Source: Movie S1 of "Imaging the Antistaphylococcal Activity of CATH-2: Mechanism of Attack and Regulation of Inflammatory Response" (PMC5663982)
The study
The authors use live confocal imaging, electron microscopy, binding assays and macrophage assays to study how the chicken host defense peptide cathelicidin-2 (CATH-2) acts on methicillin-resistant Staphylococcus aureus.

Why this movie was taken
It is the live-imaging part, showing one representative bacterium. Mid-logarithmic S. aureus were held in a thin low-melting agarose layer under HEPES buffer (pH 7.4) with 2.5 µM propidium iodide; recording was started once cells were in focus and FITC-labelled CATH-2 (0.5 µM final) was added. Four panels are stacked, top to bottom: DIC (transmitted light, cell outline); FITC-CATH-2 (green, the labelled peptide); propidium iodide (red, a DNA stain used to report membrane permeabilization); and "Custom", the merged channels. Confocal time-lapse. Scale bars 500 nm. No clock is printed and the frame interval is not stated for this movie.

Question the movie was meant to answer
Does the labelled peptide associate with the bacterium, where and when, and do propidium iodide signal and the cell's appearance in DIC change over time?

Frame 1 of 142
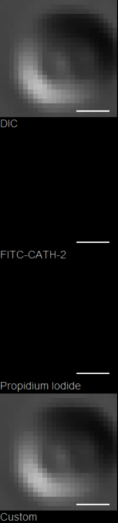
This is a single *Staphylococcus aureus* coccus, a Gram-positive cell whose one membrane lies beneath a thick peptidoglycan wall threaded with teichoic acids. Teichoic acid phosphates and phosphatidylglycerol make this envelope strongly anionic, although D-alanine and lysyl-phosphatidylglycerol partly mask the charge. CATH-2 is a short, cationic, amphipathic helical peptide, so electrostatic attraction should draw it to the envelope. It must then cross the porous wall to reach the membrane, where other cathelicidins are known to insert and disrupt the barrier. Propidium iodide tests that barrier: an intact membrane excludes it, and it fluoresces strongly only after entering and binding nucleic acid. Following both signals can show whether the peptide arrives before the barrier fails, and whether it stays at the surface or gets inside.

At present the bacterium appears untouched. Its rounded body, roughly 1.5 µm across, has a continuous, smooth refractive edge in DIC, consistent with an intact, turgid cell. No septum can be resolved, so its division stage is unknown. FITC-CATH-2 is undetectable on or around it, so the peptide has probably not yet diffused through the agarose in measurable amounts. Propidium iodide is also absent, indicating that the membrane still excludes the dye. This is the baseline for what follows.

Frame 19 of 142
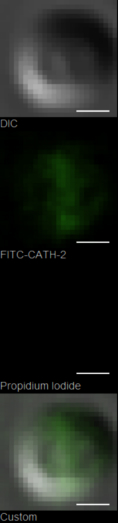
CATH-2 has reached the bacterium and is collecting first across its middle, most likely at a division septum. A faint band of FITC-CATH-2 crosses the cell from about frames 8 to 9 and strengthens steadily to frame 19, rising at much the same pace in the middle as at its ends, so the peptide seems to reach the whole cross-wall at once. The two halves carry only about a third as much label, with a faint rim around slightly darker interiors, as expected if the peptide labels the envelope of two unseparated daughters and is still largely kept out of their cytoplasm. The cell is therefore probably mid-division, although DIC does not clearly resolve the septum.

A septum packs two membranes close together, which alone could brighten the band; the same explanation was offered for septal CATH-2 in *E. coli*, without excluding specific septal targets (PMC5021996). Nascent wall and lipid II may also attract the cationic peptide, as may anionic cardiolipin, which is proposed, though disputed, to gather at division sites in other bacteria (PMC8348161).

Propidium iodide remains undetectable and the DIC outline is unchanged, so the peptide binds before any detectable entry of the dye.

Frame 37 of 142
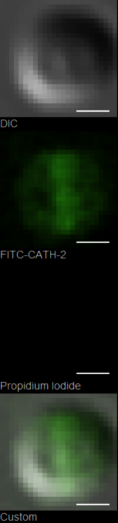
CATH-2 keeps loading onto the division site, and the membrane still holds. The midcell band brightens gradually to about frame 34, with little clear gain afterward, and it stays almost even from one side of the cell to the other. The peptide therefore seems to label the whole cross-wall, as expected for a largely closed septum seen edge-on. A still-open ring blurred through the cell's depth could look similar. Because the middle and ends brighten together, the peptide is more likely filling binding sites all along the septum than visibly spreading inward from its periphery.

The envelope of both daughters also gains FITC-CATH-2, to a little under half the septal level. The weak haze over each half is probably envelope above and below the focal plane, because a slightly darker interior can still be made out in one daughter; slight entry cannot be excluded.

Propidium iodide remains undetectable and the DIC outline is stable, so substantial binding has not yet opened the membrane to the dye. Smaller leaks, such as of ions, would go unseen.

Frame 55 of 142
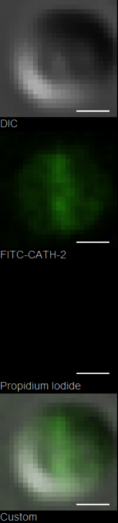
The bacterium is in a holding phase: CATH-2 stays concentrated on the septum with no clear net gain, and the membrane still excludes propidium iodide. The midcell band keeps about the same strength and width from frame 37 to frame 55. Bright spots along it change place from frame to frame, so they are probably noise rather than peptide clusters. This steady level could mean that accessible septal sites are near equilibrium with the 0.5 µM peptide outside, or that slow further binding is offset by FITC bleaching.

The haze over both daughters looks slightly more even, and the dark interior of one is harder to see by frame 55, but this is within the flicker and does not establish entry into the cytoplasm.

With the DIC outline also unchanged, septal loading at this level has not been enough to cause detectable dye entry so far. Permeabilization may need a higher local peptide density, or a slower rearrangement of bound peptide.

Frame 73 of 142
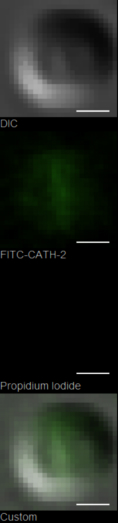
The septum remains the cell's main CATH-2 site, but this bacterium is now losing labelled-peptide signal while its membrane still excludes propidium iodide. FITC-CATH-2 dims from about frame 56 and has dropped by roughly 40% overall by frames 71 to 74. The loss is uneven: the band fades by about half at its ends but only about a third in its middle, and one daughter loses nearly half of its label while the other loses about a fifth. This ends the plateau described earlier.

Bleaching alone does not explain this. In the companion movie of the same field (Movie S2), an adjoining pair of cells that also excludes the dye fades only about 15 to 20% over these frames, and the free peptide around the cells barely changes. Something in this cell is probably altering the bound peptide: it may be redistributing toward the middle of the septum, self-quenching as it packs densely, leaving the envelope, or meeting local acidification, which dims FITC. The fading therefore does not show that the bacterium has shed CATH-2.

With the DIC outline retained, there is still no sign of lysis or dye-permeable damage.

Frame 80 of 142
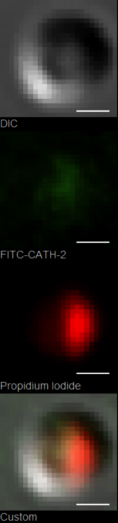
The membrane barrier has failed, abruptly and in one daughter first, and the bound peptide rearranges just before it does. At frames 75 to 76, while propidium iodide is still absent and the outline nearly unchanged, the long FITC-CATH-2 band pulls in to a compact patch at midcell, off-centre along the septum. Propidium iodide first appears at frame 77 and climbs steeply to frame 80, as expected when dye enters a breached cytoplasm and binds nucleic acid. Its strong signal fills the daughter that had already lost more peptide label and stops near midcell; the other half stays very faint. This asymmetry supports a septum closed enough to separate two compartments.

The whole outline contracts by about 10% in diameter and gains contrast at frame 77, within one interval of about 8 s by the clock of companion Movie S2. Neighbouring cells in that movie do not change then, so this is not a focus shift. It fits turgor loss, letting the stretched elastic wall recoil as solutes and water escape.

The patch brightens to frames 77 to 78, then fades within about half a minute while dye-free neighbours stay level, so bleaching is an unlikely cause; energy transfer to propidium iodide, quenching or peptide loss could explain it. Septal membrane may be collapsing, or peptide may be gathering at a damaged site. The peptide does not visibly fill the stained daughter, so dye entry need not mean equal peptide entry.

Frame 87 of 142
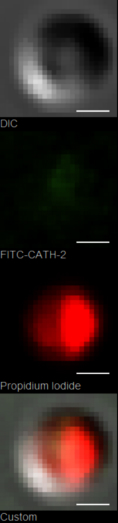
The second daughter is taking up propidium iodide too, starting soon after the first but far more slowly. In the first daughter, dye keeps binding nucleic acid until its core reaches the display limit by about frames 81 to 83, so any further rise there is hidden. The other half begins to brighten within two or three frames of the first and then rises almost linearly, at about a fifth of the first daughter's initial rate, to become obvious by frames 85 to 87, filling its rounded outline out to the far side. Its share of the signal grows from the outset, before the first daughter reaches the limit, so blur from its bright neighbour alone is an unlikely explanation.

The step in signal at midcell persists, so the two cytoplasms still do not mix freely. The second daughter may have its own smaller membrane lesion, or dye may be leaking across a damaged or incomplete septum. Its early signal near midcell fits leakage but is also where blur is greatest.

FITC-CATH-2 fades further to a weak midcell patch, without visibly filling either daughter. The DIC outline holds after its earlier contraction, with no second shrinkage on the slowly staining side. That daughter had probably already lost its turgor through a small leak, and the wall still encloses the cell despite membrane failure.

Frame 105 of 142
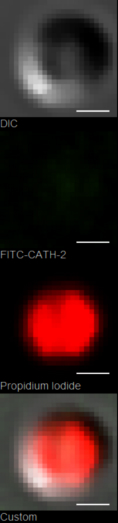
The second daughter has now lost its barrier almost as completely as the first. Propidium iodide builds steadily from frame 87, and most of this half reaches the display limit by about frame 105. The first daughter took only about six frames from first detectable dye, roughly 45 s by the companion movie's clock, against more than twenty-five frames, or about three and a half minutes, here. The second leak was therefore probably smaller or grew more slowly.

The strongest new staining appears by frames 93 to 99 away from midcell, deep in the second daughter, rather than advancing as a front from the septum. This weakens the case for leakage through the cross-wall and favors the daughter's own lesion, but dye concentrating on its nucleoid could look the same whatever the entry route. A dimmer notch near one end of midcell at frame 105 hints that the septum still separates two nucleic acid masses; saturation hides any remaining difference elsewhere.

FITC-CATH-2 fades to a trace that is still centred near midcell but too weak to map. Dye-free neighbours and the surrounding peptide in Movie S2 now fade to a similar extent, so bleaching or falling free peptide can account for much of this later loss. The steady DIC outline shows no wall rupture: permeabilization without visible disintegration.

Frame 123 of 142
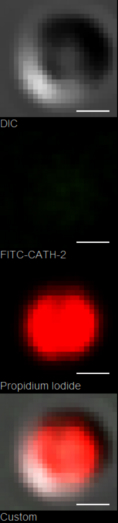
Both daughters have reached a late, permeabilized state, and the bacterium changes little from here. The second daughter evens out by about frame 114 to match the first at the display limit, so any continued dye binding is hidden there. The unsaturated margin does not dim, giving no sign that the cell is losing its nucleic acid. Chromosomal DNA is probably too large to escape through these lesions and the surrounding wall mesh.

The dimmer notch at one end of midcell stays in place through frame 123. This strengthens the earlier hint that a cross-wall still parts two nucleic acid masses, although a nucleic-acid-poor gap alone could look similar.

FITC-CATH-2 leaves only a flickering trace with no recognizable septal band, too weak to show whether peptide has entered. The DIC outline persists with no further change in size or contrast, so the wall probably still holds the dye-permeable cell together, without visible lysis.

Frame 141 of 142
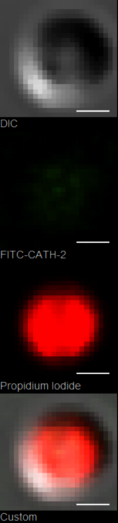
The permeabilized bacterium has reached a stable end state, with no detectable lysis. Propidium iodide stays at the display limit across most of both daughters, and its edge shifts only within frame-to-frame flicker, so the nucleic acid remains confined. The dim notch at one end of midcell persists and looks marginally deeper by frame 141, too small a change to show DNA rearrangement or loss. It still fits two nucleic acid masses parted by a cross-wall.

FITC-CATH-2 is a faint haze over the cell body, perhaps slightly stronger in frames 138 to 141, without a septal band or rim. The haze is real rather than noise: in the companion movie the dye-stained cells all keep some signal, while a neighbour that never takes up dye fades almost to nothing. Peptide may be held in the opened cytoplasm on anionic DNA, RNA or ribosomes, as LL-37 is retained inside *E. coli* (PMC6298785), but spillover from the intense dye could also explain it.

The DIC outline holds. In this cell, CATH-2 binding, strongest at the septum, precedes membrane failure, which strikes one daughter first; the wall apparently outlasts the barrier. One cell cannot establish that septal binding causes the lesion.

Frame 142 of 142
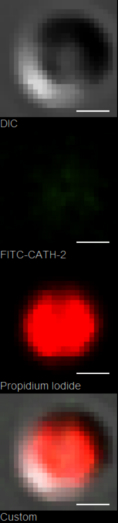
The bacterium does not visibly change in this last step: both daughters remain permeabilized, and the wall still appears to hold them together. Propidium iodide stays at the display limit across most of the cell, and its edge differs from the previous frame only within flicker, so nucleic acid remains confined. The dim notch at one end of midcell is still there, consistent with a cross-wall between two nucleic acid masses. It looks a little wider, but one frame cannot show that the daughters' DNA is retracting or separating.

The faint FITC-CATH-2 haze persists over the cell body, but its patches have changed place, so they are probably noise rather than peptide clusters. The haze could still include peptide bound inside the opened cells, but the signal is too weak to tell this from envelope binding or spillover. The unchanged DIC outline shows no late lysis.

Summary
CATH-2, a cationic amphipathic peptide, binds the anionic envelope of this *S. aureus* coccus, and its membrane later fails while the wall appears to hold. The same cell appears frame for frame in companion Movie S2, whose clock gives about 8 s per frame and 19.1 min in all. At frame 1 the cell is unlabelled and excludes propidium iodide. FITC-CATH-2 marks midcell from about frames 8 to 9 (1 min), probably a division septum, and brightens until about frame 34 (4.5 min); the rest of the envelope labels more weakly. After a plateau, its signal falls from about frame 56 (7.4 min), faster than in dye-free neighbours, and by frame 76 the band has pulled into a compact patch. Propidium iodide appears at frame 77 (10.3 min) and rises steeply in one daughter by frame 80, as the outline contracts by about 10%, consistent with turgor loss. The other daughter starts within two or three frames but fills slowly, nearing the display limit by about frame 105 (14.1 min). Through frame 142, the nucleic acid stays confined and no lysis is visible.

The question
The movie answers this clearly for sequence, partly for location and mechanism. Labelled CATH-2 associates with the bacterium from about frames 8 to 9, strongest across midcell and weaker over the envelope (frames 19 to 55). Propidium iodide stays undetectable through frame 76, then enters one daughter steeply (frames 77 to 80) and the other slowly (from about frame 79 to 105). DIC changes in one step at frame 77, when the outline contracts and gains contrast, then holds through frame 142; neighbours do not change at that moment, so focus is not the cause. Peptide entry into the cytoplasm remains unresolved because FITC is faint by then. With no peptide-free control shown, the movie cannot establish that CATH-2 caused the damage.

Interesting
1. CATH-2 prefers midcell. It may bind septal lipids or nascent wall, though two adjacent membranes alone could brighten the band, as argued for CATH-2 in *E. coli* (PMC5021996). The enrichment is clear; its septal identity is likely, and a second cell in Movie S2 shows a similar band. Co-imaging with a fluorescent D-amino acid and a membrane dye would test both, as would comparing cardiolipin-deficient mutants.

2. The daughters fill at different rates: one reaches the display limit within about six frames, the other over more than twenty-five, starting almost together. They may be sealed compartments with separate lesions, although slow leakage through the septum is possible; the whole cell contracts only once. The difference in rate is clear; its cause is uncertain. Cytoplasmic GFP bleached in one daughter would test whether the septum is closed, and faster 3D imaging could locate dye entry.

3. The peptide band becomes a compact patch at frames 75 to 76, just before dye entry and contraction at frame 77. In Movie S2 a neighbour also forms a bright peptide patch shortly before its dye signal, and others contract as they stain. This could reflect peptide gathering at a lesion or septal membrane collapse. Confidence is high for the contraction, low for the patch's meaning. Osmotic shifts, a membrane dye and a photostable, pH-insensitive peptide label would help separate these from quenching or energy transfer.

